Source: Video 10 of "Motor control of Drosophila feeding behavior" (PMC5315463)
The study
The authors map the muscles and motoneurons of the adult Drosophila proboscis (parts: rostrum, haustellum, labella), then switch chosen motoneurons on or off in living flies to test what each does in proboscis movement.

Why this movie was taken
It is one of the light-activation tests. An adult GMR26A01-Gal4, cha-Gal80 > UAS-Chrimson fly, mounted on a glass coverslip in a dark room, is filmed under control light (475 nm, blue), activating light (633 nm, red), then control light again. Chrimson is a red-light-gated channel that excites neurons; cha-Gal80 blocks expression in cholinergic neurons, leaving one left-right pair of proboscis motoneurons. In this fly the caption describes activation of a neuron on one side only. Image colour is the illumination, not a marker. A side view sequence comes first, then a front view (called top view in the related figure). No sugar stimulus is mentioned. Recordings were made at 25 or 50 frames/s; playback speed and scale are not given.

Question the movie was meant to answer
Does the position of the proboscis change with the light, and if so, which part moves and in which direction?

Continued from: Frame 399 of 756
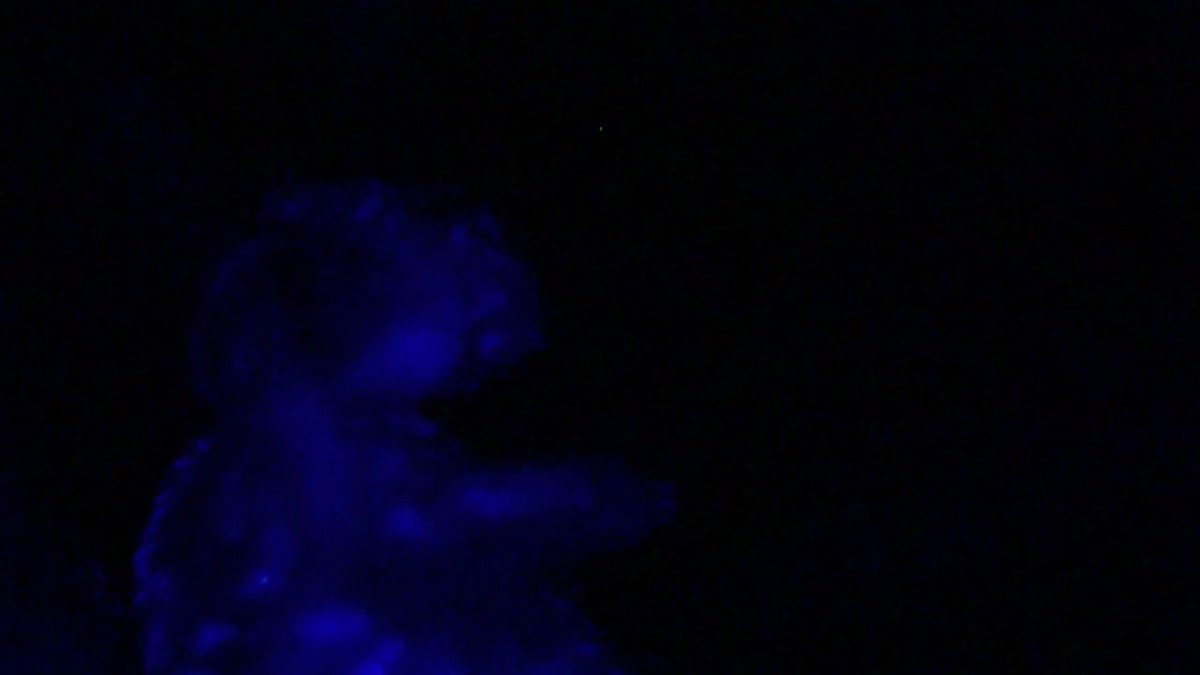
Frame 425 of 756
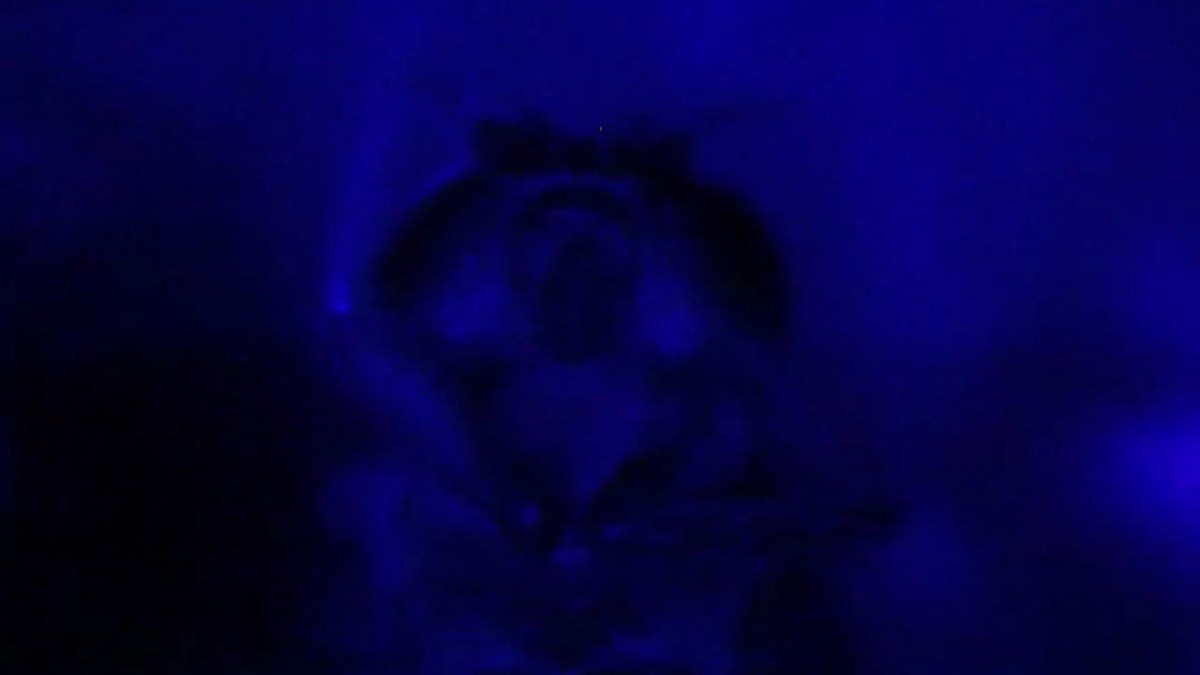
The targeted motoneuron is again under control light, with no red drive, and the fly is now seen from the front, so this is the baseline for the sideways test. The viewpoint changed through a cut, so none of the difference from the side view is movement by the fly.

The dark eyes flank the head, and a rounded, dark-centred structure lies between them near the midline. It may be the proboscis folded in its recess and seen nearly end-on, but dim light and blur prevent me from separating rostrum, haustellum and labella. No part clearly leans toward either eye, as expected if neither side's muscle is pulling harder.

The tapering region below is probably the underside of the front thorax with the foreleg bases, and the thin process reaching sideways is probably a leg.

If only one motoneuron of the pair responds to red light, its muscle should pull unopposed by its partner, and the organ could swing or twist off the midline as it protracts.

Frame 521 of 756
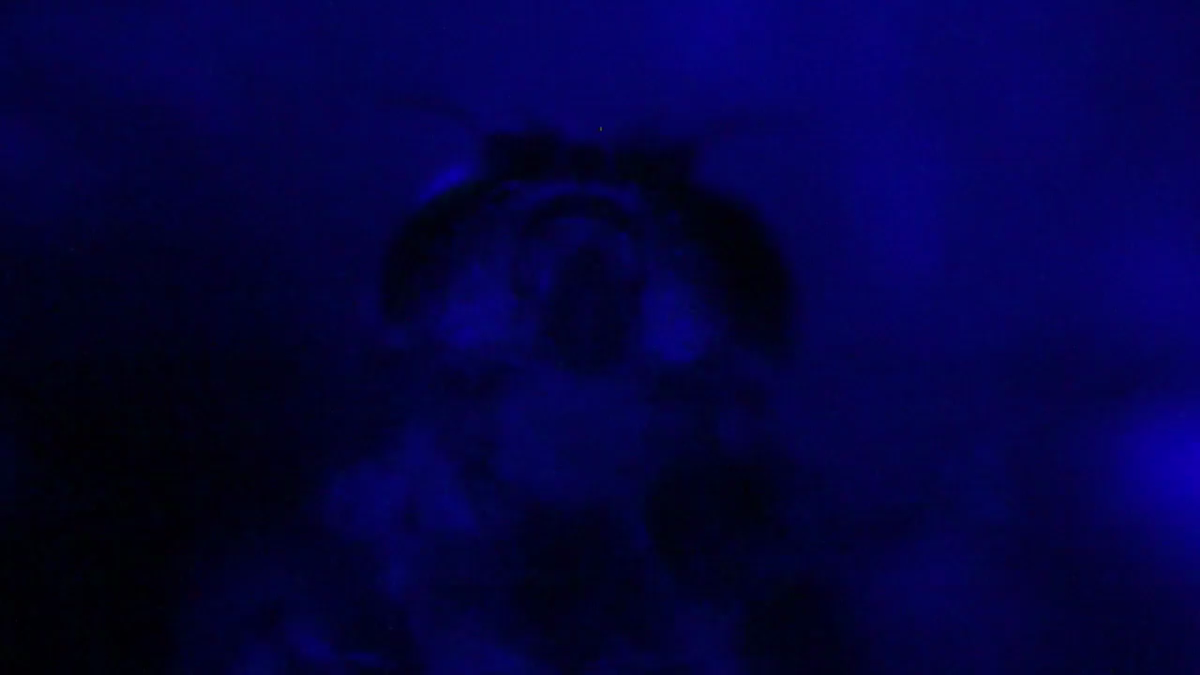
The fly keeps its proboscis folded and centred under control light while its legs go on struggling, giving a stable baseline for the sideways test. The dark-centred oval stays between the eyes throughout, moving only slightly along with the head, with no lasting lean to either side. That steadiness supports reading it as the folded proboscis in its recess. Any weak excitation of Chrimson by blue light evidently does not pull it visibly off the midline.

The paired dark projections at the head's front edge, with fine processes spreading outward, are probably the antennae and their aristae, so this view looks largely at the underside of the head.

The legs are far less still: a limb reaching past one eye withdraws early on, others fold and extend below, and one briefly blurs across the region behind the head. As in the side view, thoracic motor activity continues without proboscis movement, though dim light could hide small twists.

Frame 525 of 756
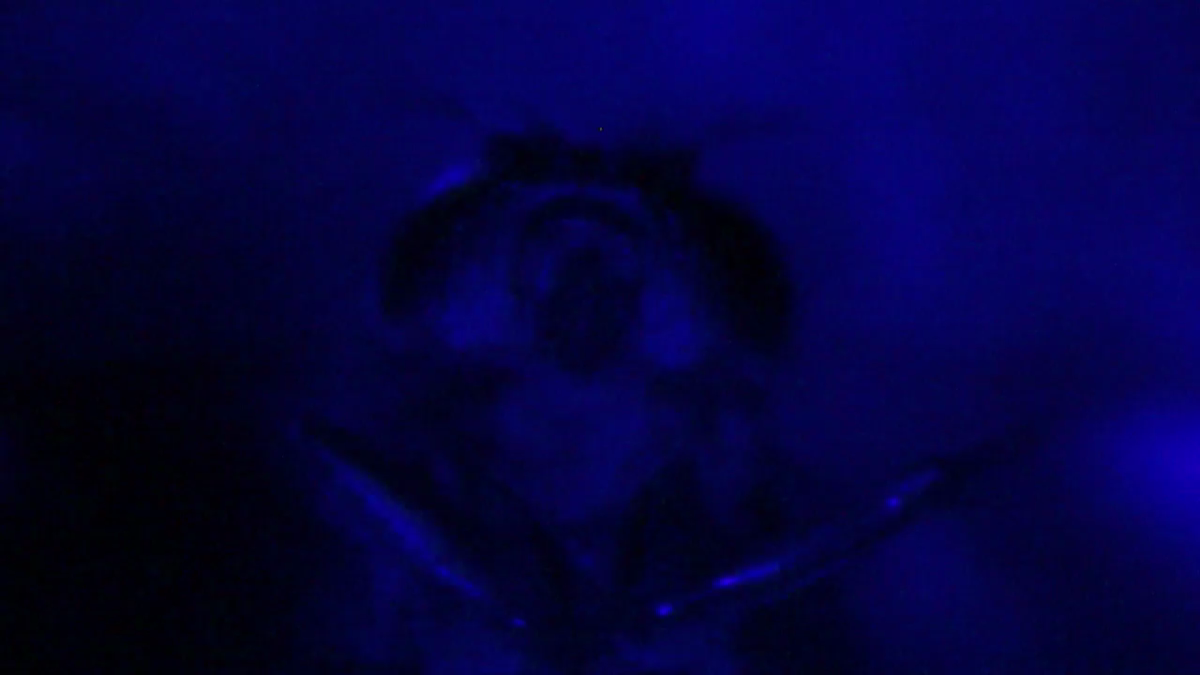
The fly throws both forelegs outward within four frames under control light, while its proboscis stays folded on the midline. At first the limbs are folded and blurred below the head. They then sweep apart and settle into a nearly symmetric V, changing little over the last two frames. Left and right leg motoneurons in the thoracic ganglia are probably recruited together here, perhaps as part of the struggle against the mount, although the joints involved cannot be identified securely.

The two dark bands converging below the pale tapering region are probably the foreleg bases, which supports reading that region as the underside of the front thorax.

The dark-centred oval between the eyes neither lengthens nor leans during this sudden movement. Strong, two-sided leg activity therefore does not visibly drag the organ sideways, so a lasting deflection under red light would be harder to blame on struggling. Dim light could still hide a slight twist.

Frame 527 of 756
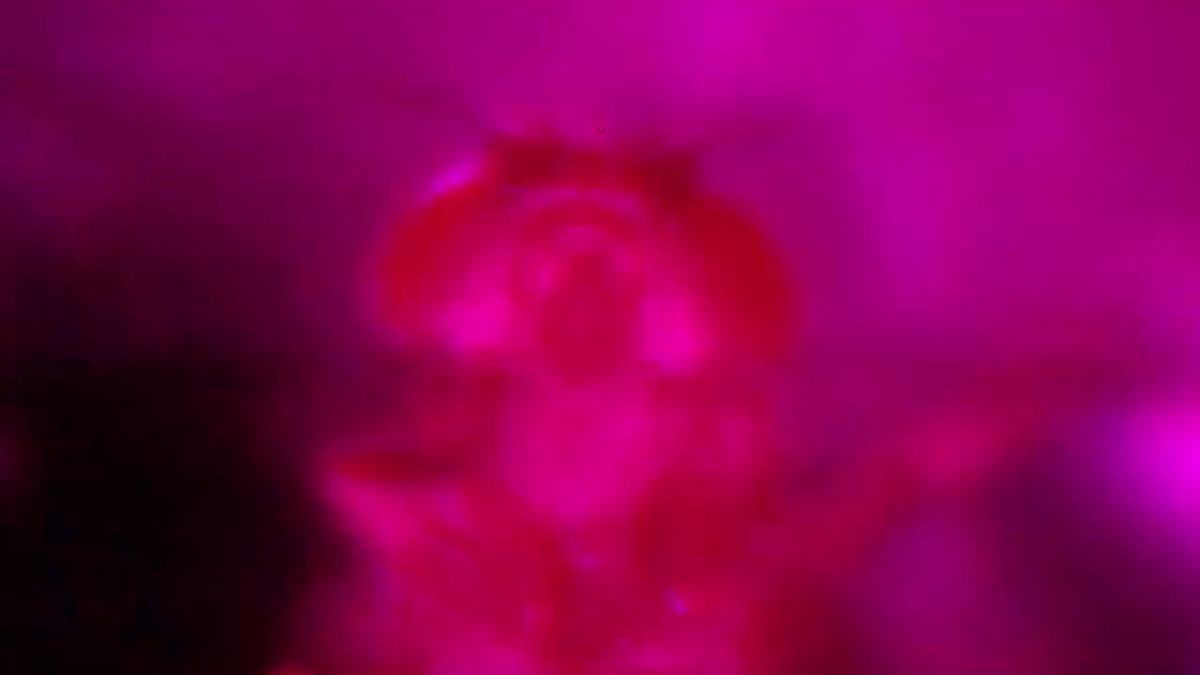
The targeted motoneuron has just come under red drive in the front view, so its Chrimson channels should be opening and depolarizing it, but the proboscis has not visibly responded. The dark-centred oval still sits between the eyes on the midline, with the same length and no lean or twist toward either side. At most two frames of red light have passed, and the side view showed the rostrum swinging out over many frames, so spikes, transmission and muscle force probably have not yet built up enough to move it.

The eyes, antennae and oval keep their positions across the switch, so there is no sign of a cut, and this folded, centred posture is a direct starting point for the sideways test. The forelegs still spread below the head, though their outlines are too smeared to tell whether they moved. This blur could also hide a slight deflection of the proboscis.

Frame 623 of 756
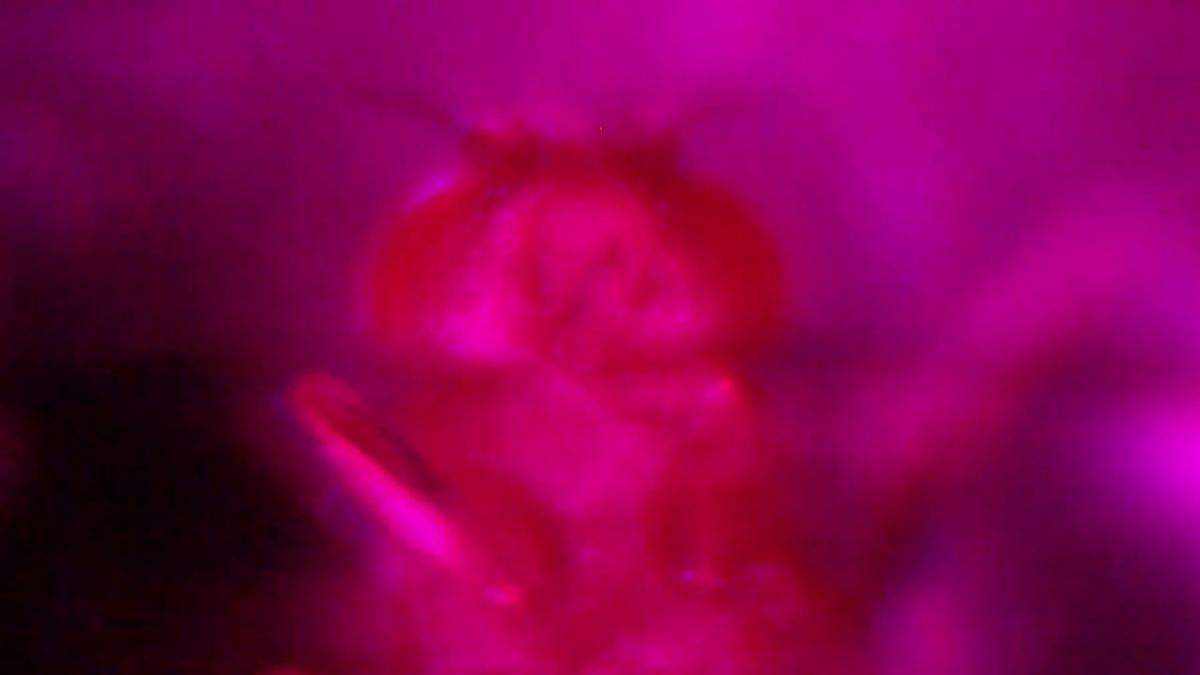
The fly swings its proboscis off the midline under red light, as expected if one motoneuron of the pair drives its muscle without a matching pull from its partner. The organ stays centred at first. Between 16 and 32 frames after the switch it tilts toward one eye, a lag like that of the side-view protraction. The displacement then grows, and a lobed end, probably the haustellum and labella, reaches beyond the rear margin of the head on that side and is still there at the end. The shift builds over tens of frames and persists, so it suits sustained muscle force better than a twitch.

The eyes and antennae hold nearly still, so the proboscis turns relative to the head. The opposite foreleg repeatedly rises and folds without reversing the lean, which argues against dragging by that limb.

This view cannot show whether the active muscle lies on the side of the lean or opposite it, or how much the haustellum unfolds. Return to the midline under control light is the remaining test.

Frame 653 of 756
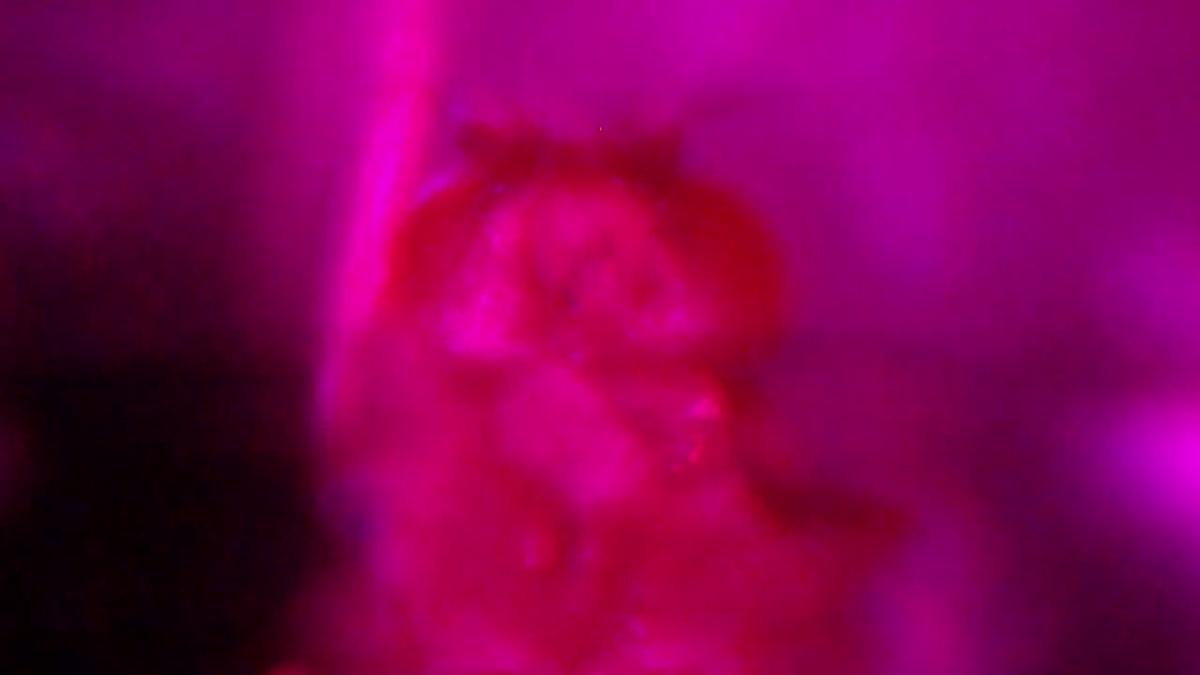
The fly keeps its proboscis deflected to the same side while red light continues, so the imbalance between left and right muscle pull is probably being sustained by steady drive to the Chrimson-expressing motoneuron. The organ still slants across the underside of the head, and its lobed end still lies beyond the rear head margin on that side. That end shifts a little, sitting closer to the head midway and reaching slightly farther back at the close, but it never returns to the midline. Small changes in opposing muscle tone could cause this, although blur and nearby leg segments make the tip uncertain.

The foreleg opposite the lean swings up past the eye, folds below the head, then rises again. The lean persists through both postures, so that limb is not holding the organ aside. The lean-side foreleg also moves, extending outward at the end, and lies close enough that brief contact with the tip cannot be excluded.

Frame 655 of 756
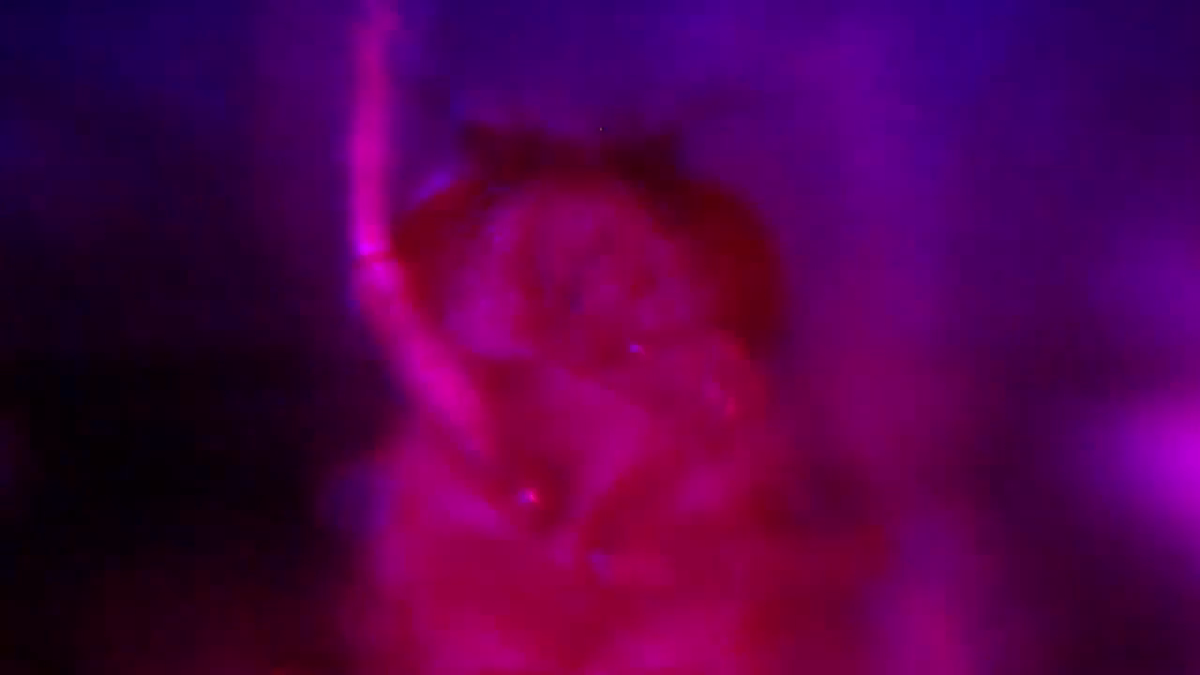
The targeted motoneuron is starting to lose its red drive, so its Chrimson channels should begin to close, but the proboscis has not returned to the midline. The fly is lit by a dimmer mixture of red and control light, so the switch is probably only partly captured and some drive may remain. A rounded lobe still lies at the rear head margin on the side of the lean, where the deflected tip was. As at the side-view switch, a lag is expected while firing stops and the muscle relaxes.

The foreleg opposite the lean moves within these two frames: a joint is now resolved beside the eye, and the limb angles inward below the head. The lean-side foreleg no longer shows its clear outward reach and may have folded in close to the lobe, so the tip's exact outline is uncertain. The eyes and antennae stay in place, giving no sign of a cut, so the coming control period can test whether the deflection depends on light.

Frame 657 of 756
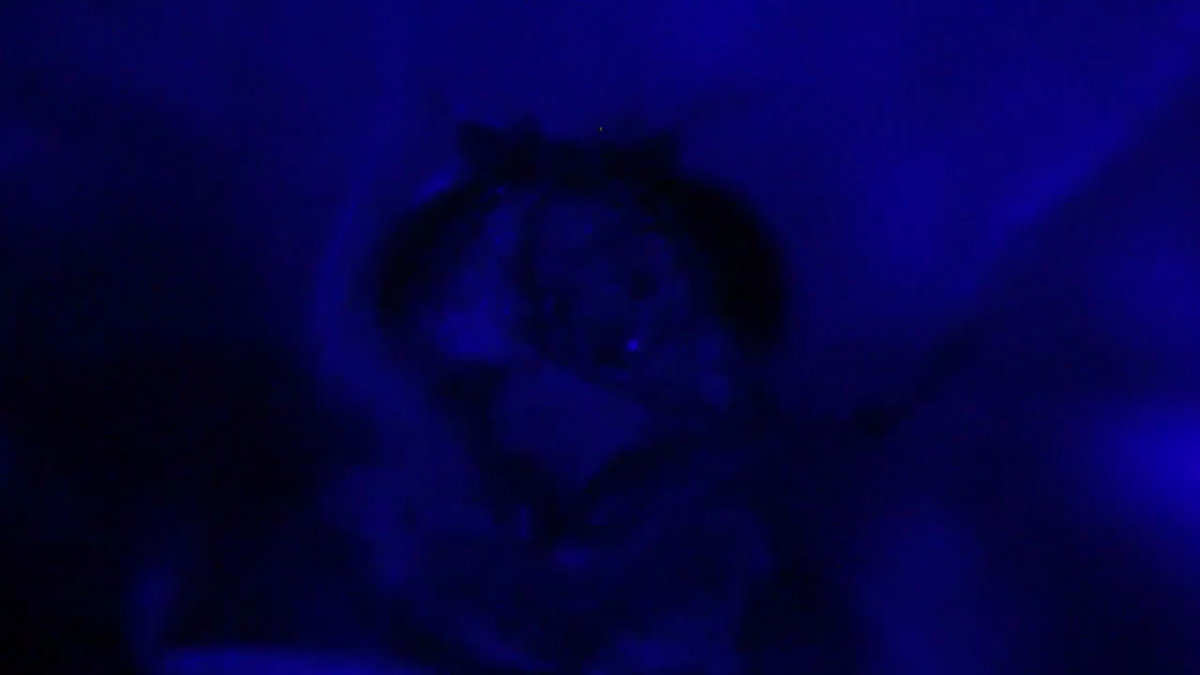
The targeted motoneuron has now lost its red drive completely, so its Chrimson channels should be closing and its firing stopping, but the proboscis has not visibly swung back. A faint rounded lobe still lies at the rear head margin on the side of the lean, in nearly the same place relative to the eye as under the mixed light. At most two frames have passed, and in the side view the rostrum took up to 16 frames to fold, so residual muscle tension is probably still holding the organ aside. Dim light could hide the start of its return.

The lean-side foreleg now appears as a thin, bent limb reaching outward, as it did before the switch, so my suggestion that it had folded in was probably wrong; mixed light may simply have hidden it. The opposite foreleg is reduced to a faint band beside the eye, so its movement is uncertain. The eyes and antennae stay put, so the test of return continues without an evident cut.

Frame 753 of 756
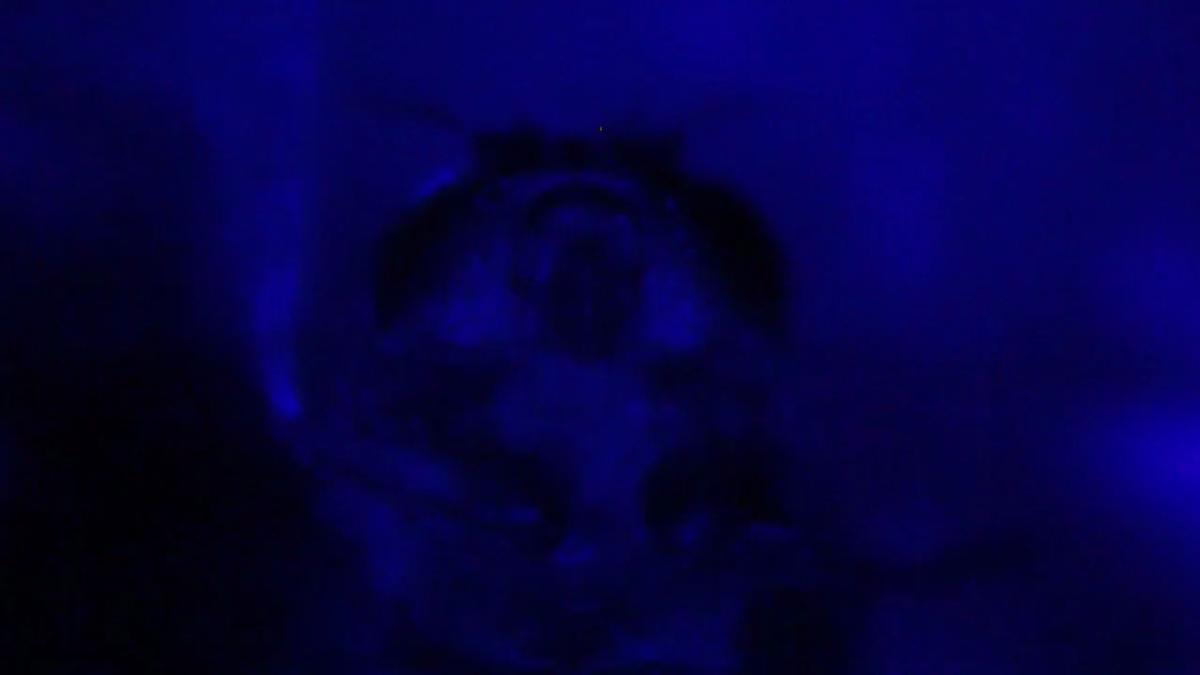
The fly brings its proboscis back to the midline and refolds it under control light, as expected once the targeted motoneuron stops firing and its muscle no longer pulls against a weaker or silent partner. Within 16 frames the lobed end is gone from the rear head margin and the dark-centred oval is back between the eyes. It lies slightly toward the lean side at first, but a few frames later it sits where it did before red light, to within about 1% of head width, and stays there. The recovery is therefore prompt and essentially complete, with no sign of lingering one-sided tension. Elastic recoil, retractor muscles or both probably do the refolding, as in the side view.

The legs keep struggling: the foreleg opposite the lean crosses its eye, drops, then rises again, while the other changes posture below the head. The organ stays folded throughout, so leg contact is an unlikely cause of the deflection.

Centred, deflected under red, then centred again makes one-sided, light-driven pull the best explanation, though this is one cycle per view. Which side the active muscle lies on remains unresolved.

